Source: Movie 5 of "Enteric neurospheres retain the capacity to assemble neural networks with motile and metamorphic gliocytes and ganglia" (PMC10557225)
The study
The authors grow neurospheres (spherical cell clusters containing enteric neural stem cells) from the intestine of gestational day 14 mouse fetuses, compare two culture media, neurosphere medium and self-renewal medium (SRM), and study the neural cultures that develop.

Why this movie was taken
It records live an older culture grown from enzymatically dissociated neurosphere cells, kept adherent in SRM. Filming began on day 18. It is label-free transmitted light in one panel, so cell types are judged by shape only. The paper calls the cell clusters ganglia, the strands between them neurite bundles, and the elongated cells on or between the strands gliocytes (enteric glia). An automated microscope took overlapping image tiles every 5 min for 48 h, stitched into panoramas. No clock is printed, and the exact time of each frame is unsure. Open and solid red arrows were added by the authors to point out selected cells. Scale bar 100 µm.

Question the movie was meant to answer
What, if anything, do the cells, clusters and strands of an established enteric neural culture do over two days?

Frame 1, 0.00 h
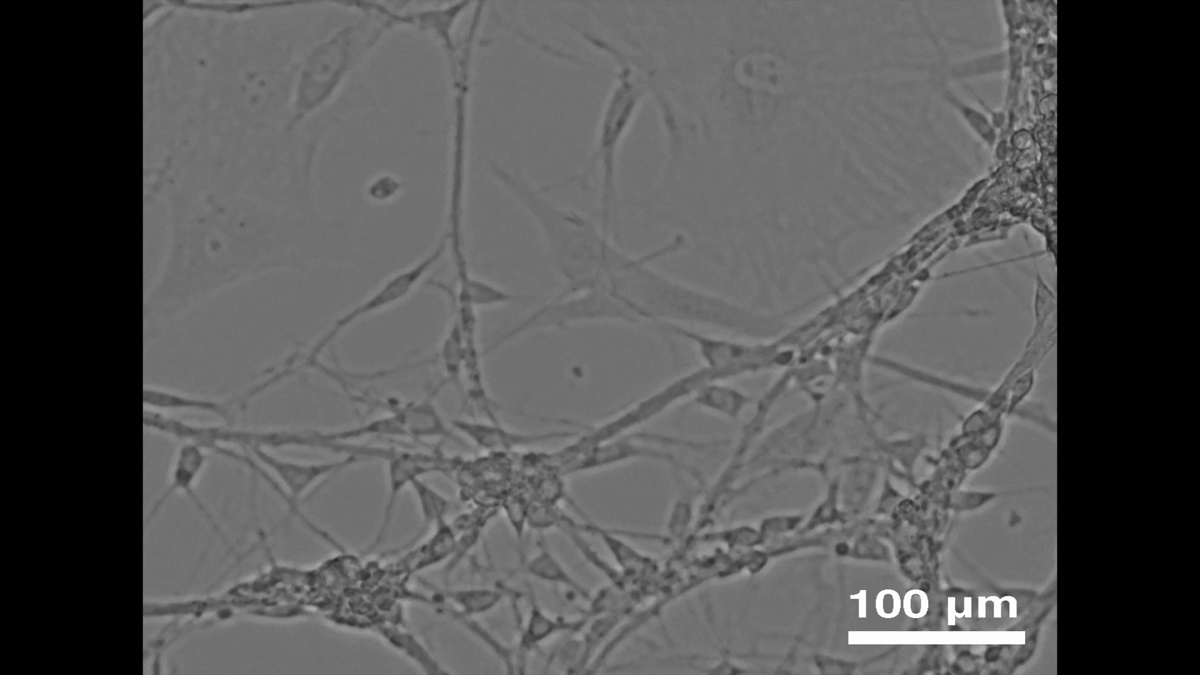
Enteric neural stem cells from the fetal gut have, by day 18, organised themselves into a network resembling the enteric plexus. Round cell bodies, probably mostly neurons, pack into compact ganglia about 50-80 µm across, and taut neurite bundles run between them. Spindle-shaped and triangular cells with thin processes, judged by shape to be gliocytes, sit along the bundles or bridge the gaps. Beneath and between them lie very thin, spread cells with pale nuclei and faint internal fibres, probably fibroblast- or smooth-muscle-like cells that came along with the gut tissue.

In the gut, neurons signal along such strands while glia ensheathe and support them. In culture, dissociated cells probably reach this layout through adhesion between neurons, bundling of axons and tension along the strands, which would pull cell bodies together and straighten the bundles. The film asks whether the result is finished architecture or still being remodelled by migration, division or traction.

At this moment the network is well connected: straight strands converge on the ganglia, and rounded bodies line the thicker ones like beads, so cells may be travelling along them or simply lodged there. A few small, dark, round bodies could be dying cells or debris. One frame cannot show movement.

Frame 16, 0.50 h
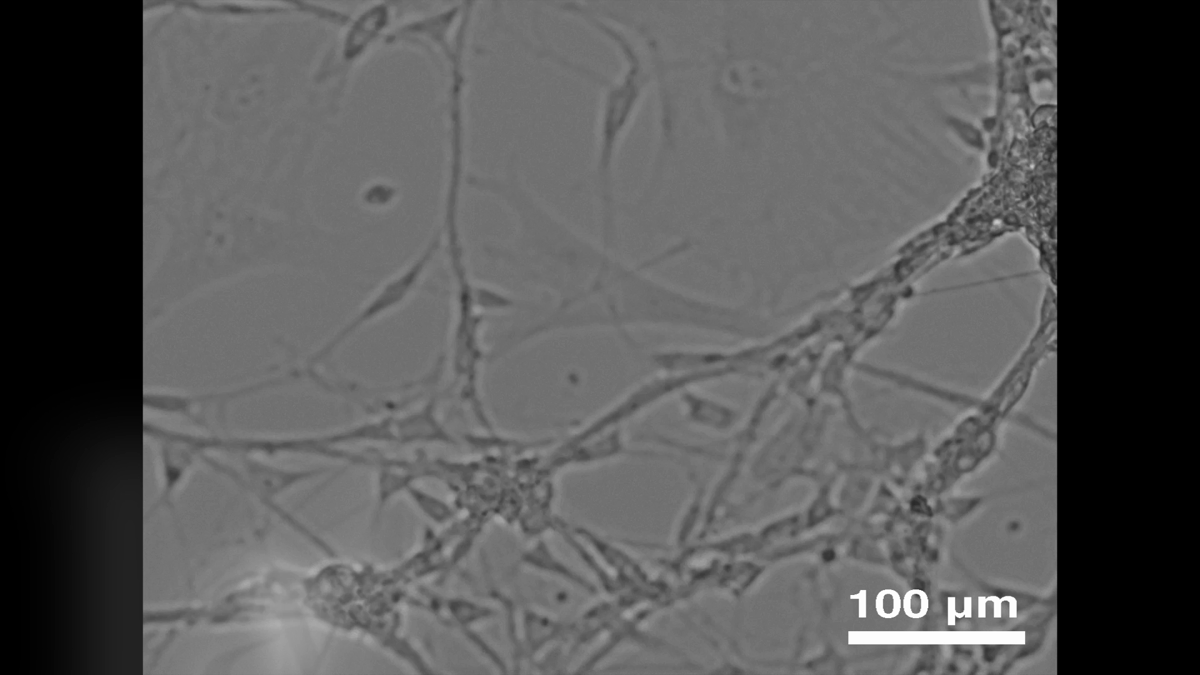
The network's layout holds while individual cells move over it, so by this point the framework is stable but its cells are not fixed. The clearest traveller is an oval cell beside the uppermost strand: from lying flat in the open gap it creeps tens of micrometres toward the strand and ends compact and sharply outlined next to it. By shape it is probably a gliocyte.

On the thick bundle, a triangular cell draws out into a spindle lying along it, probably by letting go of a side attachment and realigning. Small bodies on the bundle shift slightly, which favours some being mobile rather than lodged. The broad, veil-like cell in the central gap also redraws its edge, consistent with lamellar, actin-driven spreading.

Ganglia and major strands keep their connections, and no division is seen. The bright haze over the lower ganglion's flank is an added caption fading in, not cell loss.

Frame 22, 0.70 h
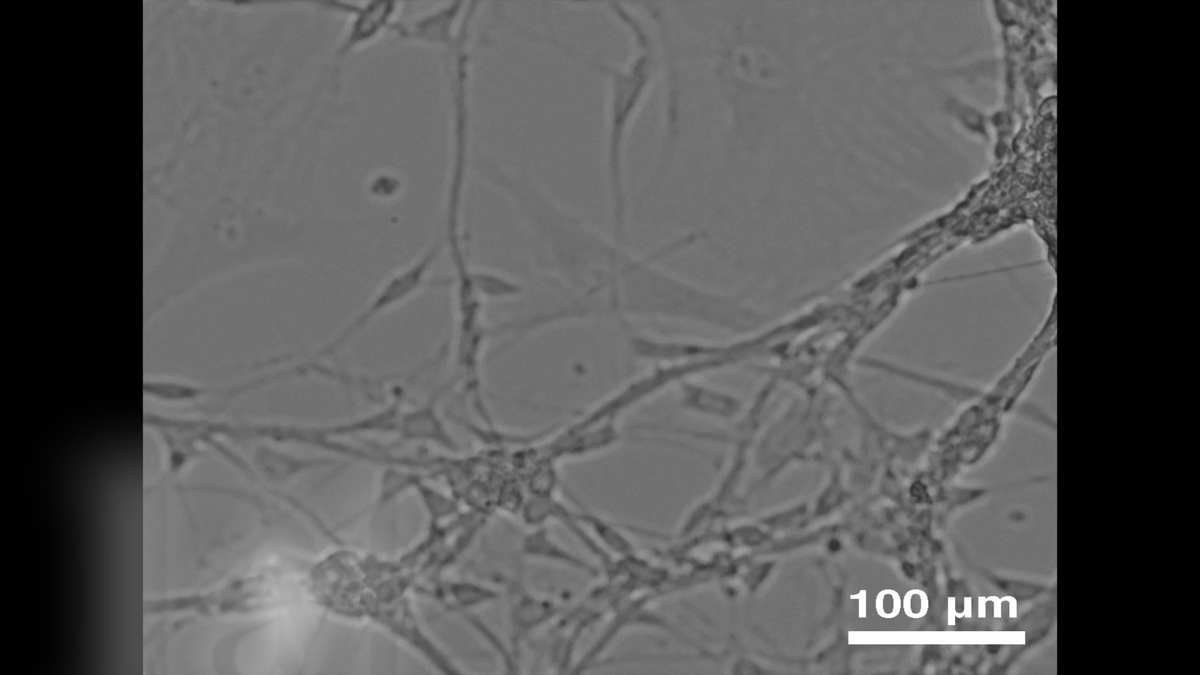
Gliocytes keep adjusting their shape and grip on a framework that does not change. The whole field shifts slightly, probably stage or stitching offset, so only movement relative to neighbours counts.

The spindle cell lying along the thick bundle extends its free end roughly 10-15 µm into the gap, toward the fine process hanging from the elongated cell above. That upper cell body slides a few micrometres the opposite way along its own process, as expected if the nucleus is hauled through an anchored, bipolar cell. The oval cell beside the uppermost strand barely advances, but its trailing sheet narrows to a thin tail, probably rear retraction completing its earlier move.

Next to the central ganglion, an oblique oval cell swings upright into a triangle, perhaps re-anchoring. A fine strand running to the lower ganglion changes from straight to slightly bent, hinting at a change in local tension. Ganglia and main bundles stay connected, and no division is visible.

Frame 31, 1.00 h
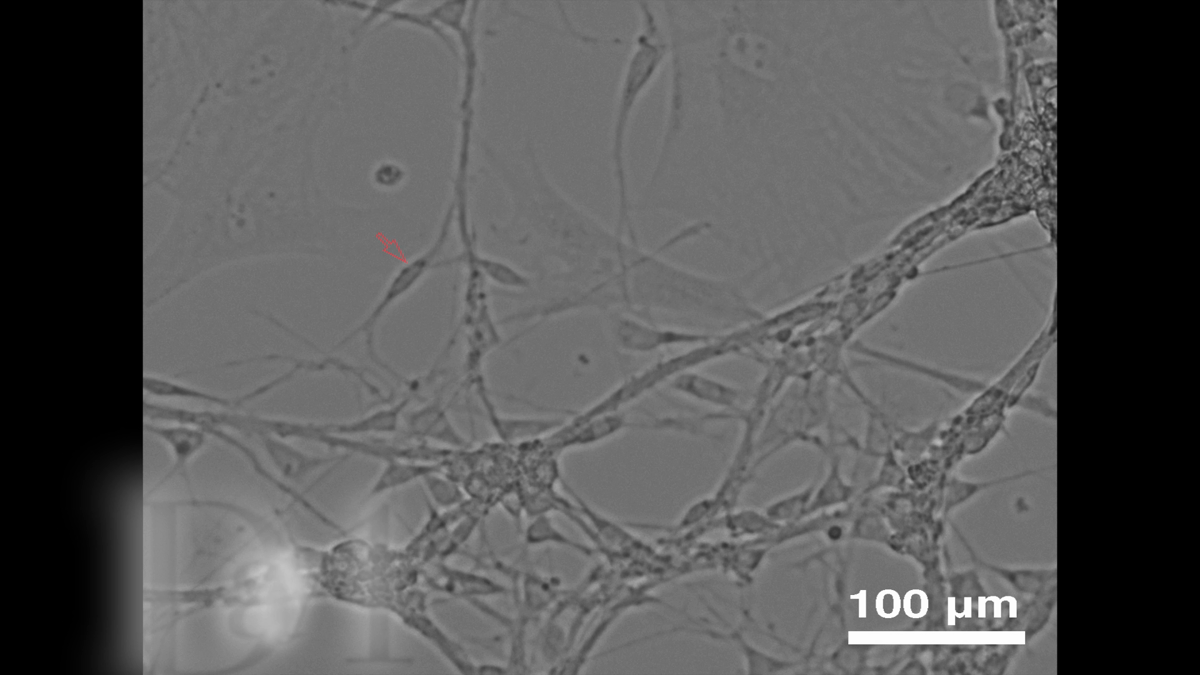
The gliocytes are now changing how their processes attach rather than moving their cell bodies far, and the network still holds. In the arrowed bipolar cell beside the tall strand, the single trailing process becomes a fork. A short side branch appears near the body, then spans about 40 µm to the small dark body above the horizontal bundle, while the other arm keeps its old course. Over such a short time, that length fits an existing bundle of processes unzipping better than fresh growth, though sharper focus may also reveal fine neurites. The cell's front process still merges with the strand, and its body barely moves relative to its neighbours, so it is probably held under tension from both ends.

Elsewhere, the spindle cell on the thick bundle broadens its free end into a triangle while extending farther, suggesting lamellar spreading. The elongated cell above it continues up its own process, and the spindle above the horizontal bundle sends a tapered tip toward that bundle. No division is visible.

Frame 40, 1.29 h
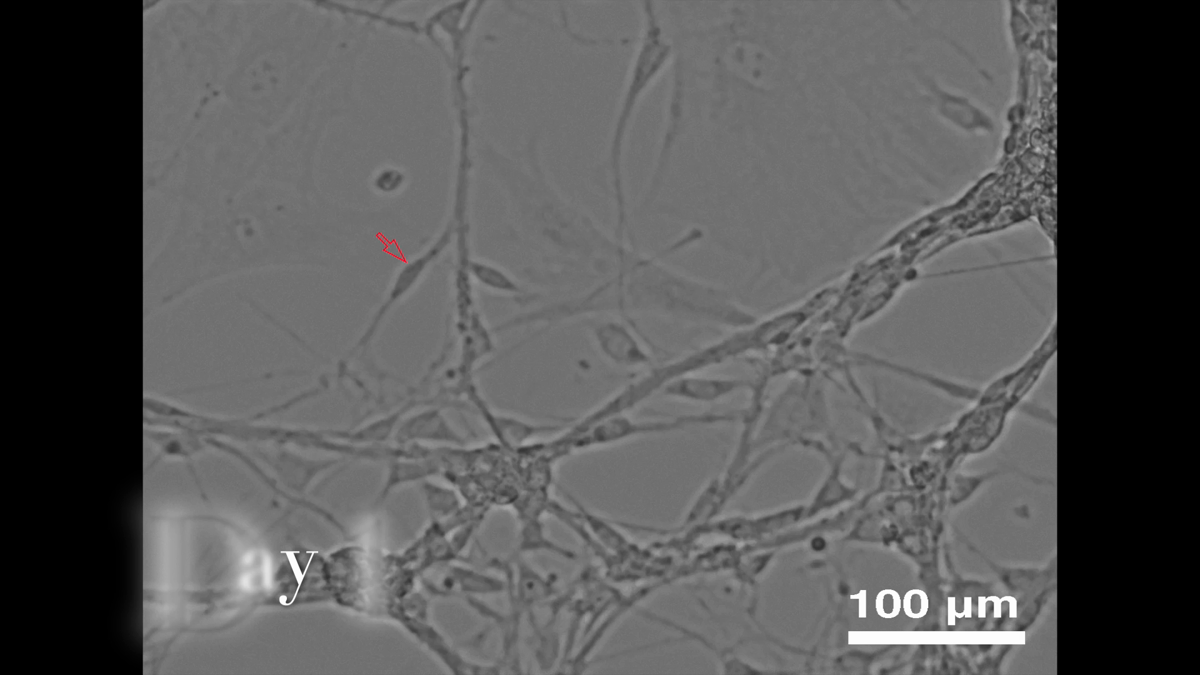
The arrowed gliocyte's processes are joining again, reversing the split seen in the last note. The fork slides steadily away from the cell body by roughly 25-30 µm, leaving one straighter trailing process that branches only near the fine neurites above the horizontal bundle. This supports the unzipping reading: adhesion pulls the arms together while tension can peel them apart, as in cultured axons. The small dark body near the former side arm's end moves about 20 µm to the foot of the tall strand, perhaps shifting the balance of tension.

Below the elongated bipolar cell, a gliocyte shortens its long process on the thick bundle and pivots into a compact oval, tethered by a steeper stub. It is probably retracting one grip before choosing another direction. Beside the large ganglion, a triangular cell stretches into a spindle pointing into the open gap. The arrowed cell body hardly moves, the ganglia and main bundles persist, and no division is visible.

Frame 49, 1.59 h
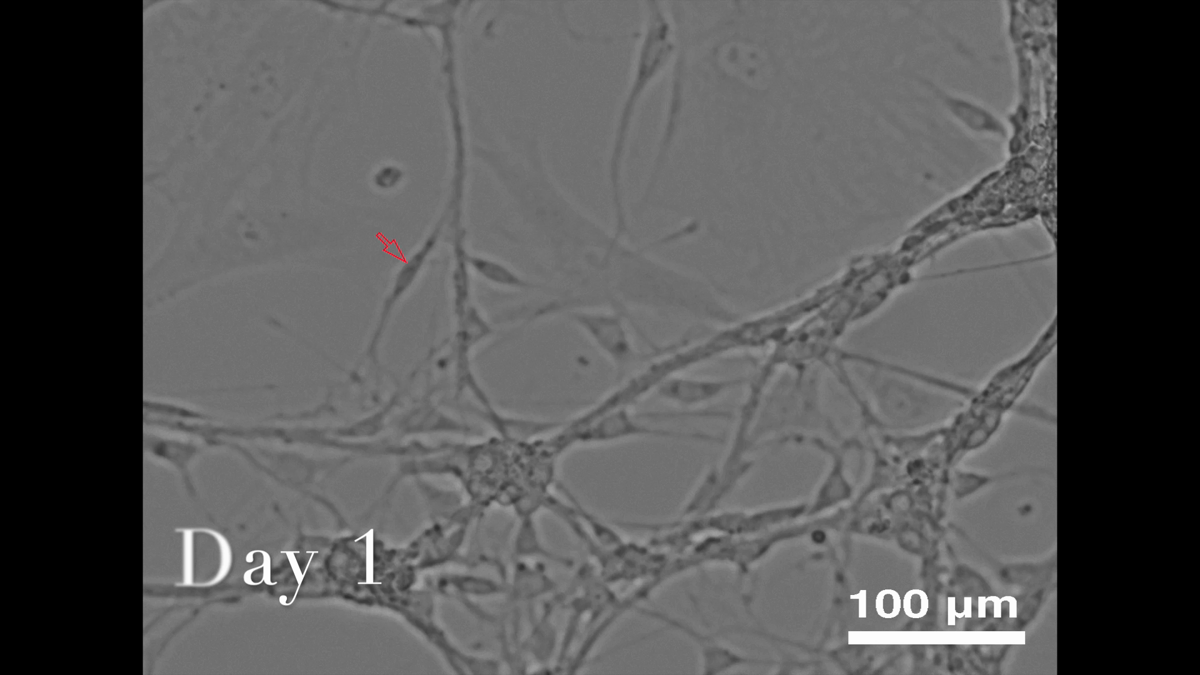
The arrowed gliocyte is shifting its far grip toward the tall strand while its body stays nearly in place. Step by step, the foot of its trailing process slides about 15 µm toward the strand, so the process steepens. Its side neurite, which ran obliquely down to the horizontal bundle, sags and becomes hard to see. A separate straight filament in the gap shortens steadily by roughly 15-20 µm behind a slightly thickened tip, as a retracting process would. Local pulling and loss of weak contacts probably move the branch point together; fading from focus alone would not explain the moving tip.

The gliocyte below the elongated bipolar cell has now chosen a direction: it backs about 10 µm away from the thick bundle and widens its opposite end into the gap, so polarity has probably flipped. Near the large ganglion at the top of the thick bundle, an oval cell lengthens until its tip touches the bundle. The central ganglion looks slightly rounder, possibly compacting. Main connections persist, and no division is visible.

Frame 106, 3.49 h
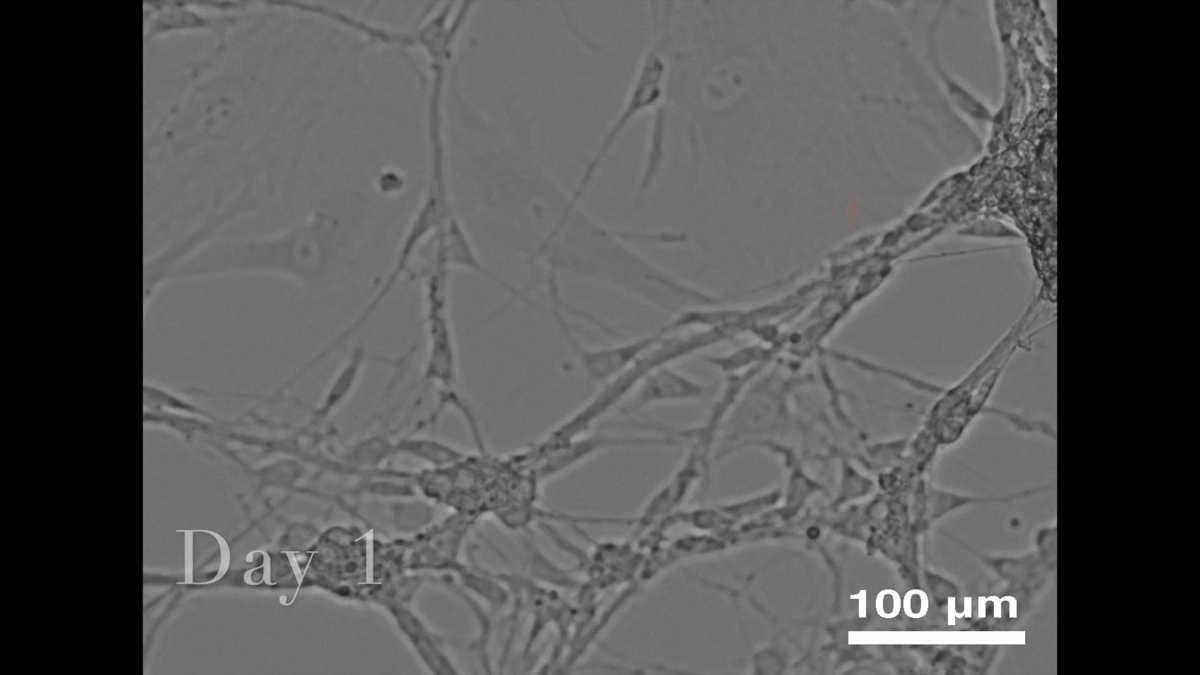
Gliocytes are now travelling to strands and settling on them, and neuron-like bodies on the strands are gathering into clumps. The arrowed gliocyte, long held in place, advances roughly 20 µm along its front process until its body abuts the tall strand, trailing a thin process. Nuclear hauling between anchored ends would explain this. Across the strand, the oval cell also closes in and spreads into a triangle. The gliocyte in the central gap reverses again, touching the thick bundle by about 2.9 h and then stretching along it.

On the right-hand strand, rounded bodies that were spread out draw into a compact knot, leaving the stretch toward the large ganglion thin and sheet-like. This favours mobile bodies, with adhesion and traction perhaps seeding a small ganglion. The large ganglion looks denser, but is cut off by the field edge. The elongated bipolar cell's process straightens as its foot swings toward the tall strand.

The central ganglion flattens into an oval, so its earlier rounding was not lasting compaction. Main connections hold, and no division is visible.

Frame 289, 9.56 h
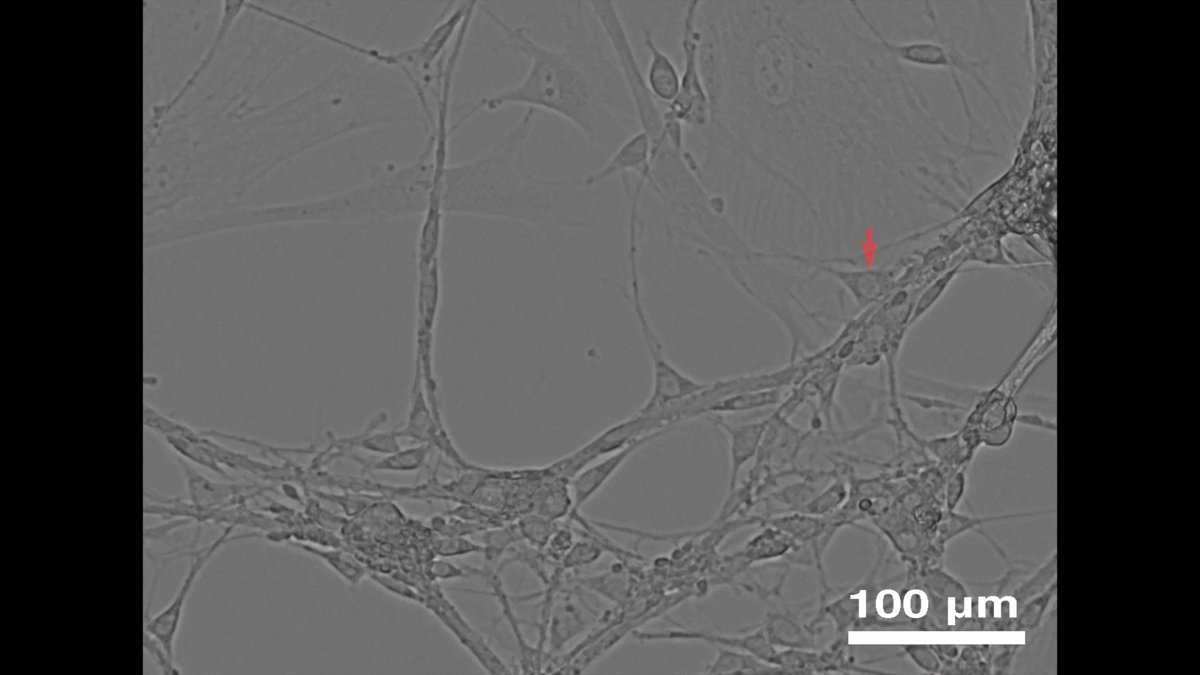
The network itself is now being remodelled: weak side attachments merge into fewer, smoother strands as gliocytes settle on them. Beside the tall strand, the gliocytes that abutted it flatten in line with it, and by about 7.5 h the side triangle has vanished into it. The separate trailing processes are gone by 9.56 h, leaving one taut, beaded cord. Adhesion probably zips the processes together; in cultured axons, tension by itself favours peeling apart (PMC5478281). The central ganglion stretches along its bundles, and its neighbour below draws closer, consistent with traction on whole ganglia.

Traffic also runs outward. The solid-arrowed cell already bulges from the thick bundle near the large ganglion at 3.9 h and is a triangle anchored there by about 6 h. The central-gap gliocyte rises off the bundle, and the bipolar cell's process swings back to meet its tip, making a long tether. The right-hand knot rounds up without clearly growing, weakening the idea of a new ganglion.

A flat, probably fibroblast- or smooth-muscle-like cell crosses the tall strand between 7.5 and 9.3 h without visibly bending it. Another spreads down to the elongated bipolar cell, rounds up within about 0.2 h near 9.2 h, then begins to lengthen again as one cell, so contraction on contact is likelier than division.

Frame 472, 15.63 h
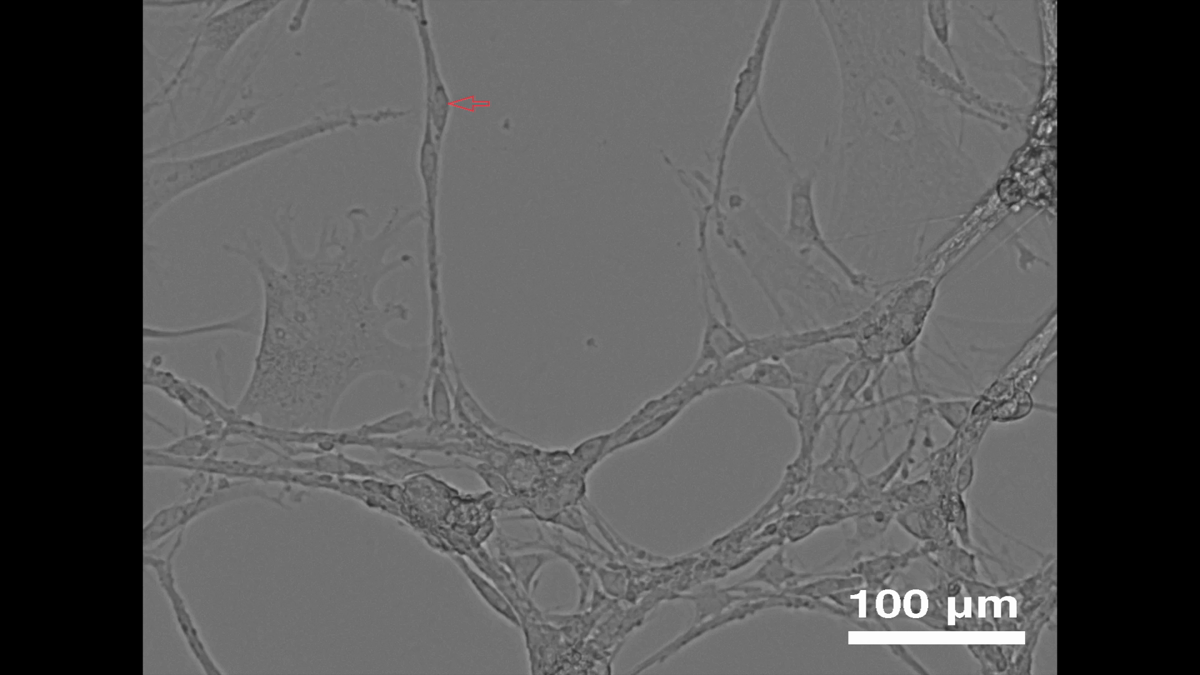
The network keeps coarsening: cell bodies gather into new nodes and leave cleaner strands between them. On the thick bundle, loosely lodged bodies draw together from about 12.6 h into a smooth, compact cluster roughly 40 µm long, and the stretch toward the large ganglion becomes thin and straight. This revives the idea that cell adhesion and traction seed small ganglia, now at a different site from the right-hand knot. The lower ganglion also tightens, and the opening beside the central ganglion gets a smoother rim.

Gliocytes both leave strands and travel along them. The solid-arrow cell gives up its anchorage, backing into the gap while a trailing process still holds the bundle. On the tall strand, the open-arrow cell and a companion that bulges out beside it slide along the strand, the arrowed one by roughly 65 µm, away from the central ganglion.

Flat cells, probably fibroblast- or smooth-muscle-like, move independently. One, which carries two nuclei, spreads a fingered lamella toward the tall strand from about 12.3 h, and another pulls its tip back across the strand. A long process across the gap still reaches the strand at 14.0 h and is lost by 14.8 h, probably by releasing its grip. No division is visible.

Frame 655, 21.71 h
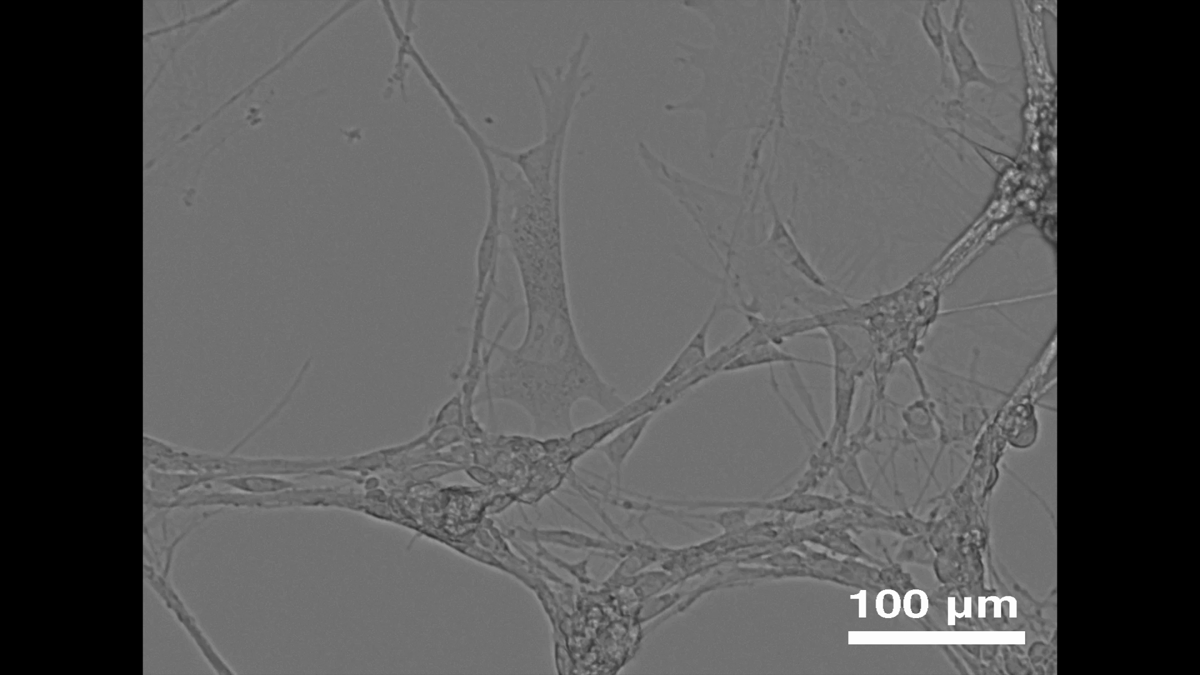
A flat, probably fibroblast- or smooth-muscle-like cell crosses the tall strand, which then bows toward it, so non-neural neighbours may reshape the network too. Its leading fingers lie beyond the strand by about 16.4 h, and both nuclei have passed by about 18.7 h. Part of its tail stays behind above the horizontal bundle as a lone, straight process. From about 20.3 h the open-arrowed gliocyte, which had lain along the strand, comes off it beside the flat cell; by 21.71 h it hangs between the two, still tethered to the strand. There the strand, straight at first, bows roughly 40 µm. Actomyosin traction by the flat cell, directly or through this gliocyte, is the likely cause, though a shifting upper anchor may contribute.

Ganglia remain plastic. The central ganglion and its lower neighbour press together, and the small opening below them closes, extending the coarsening. The thick-bundle cluster, however, loosens into a knobbly group from about 16.7 h, so its smooth compaction was not lasting.

The solid-arrow gliocyte remains tethered to the bundle and narrows into a spindle, while the elongated bipolar cell leaves the field along its strand. Another flat cell rounds up between 15.6 and 16.4 h and is still round at 20.6 h, with no daughters.

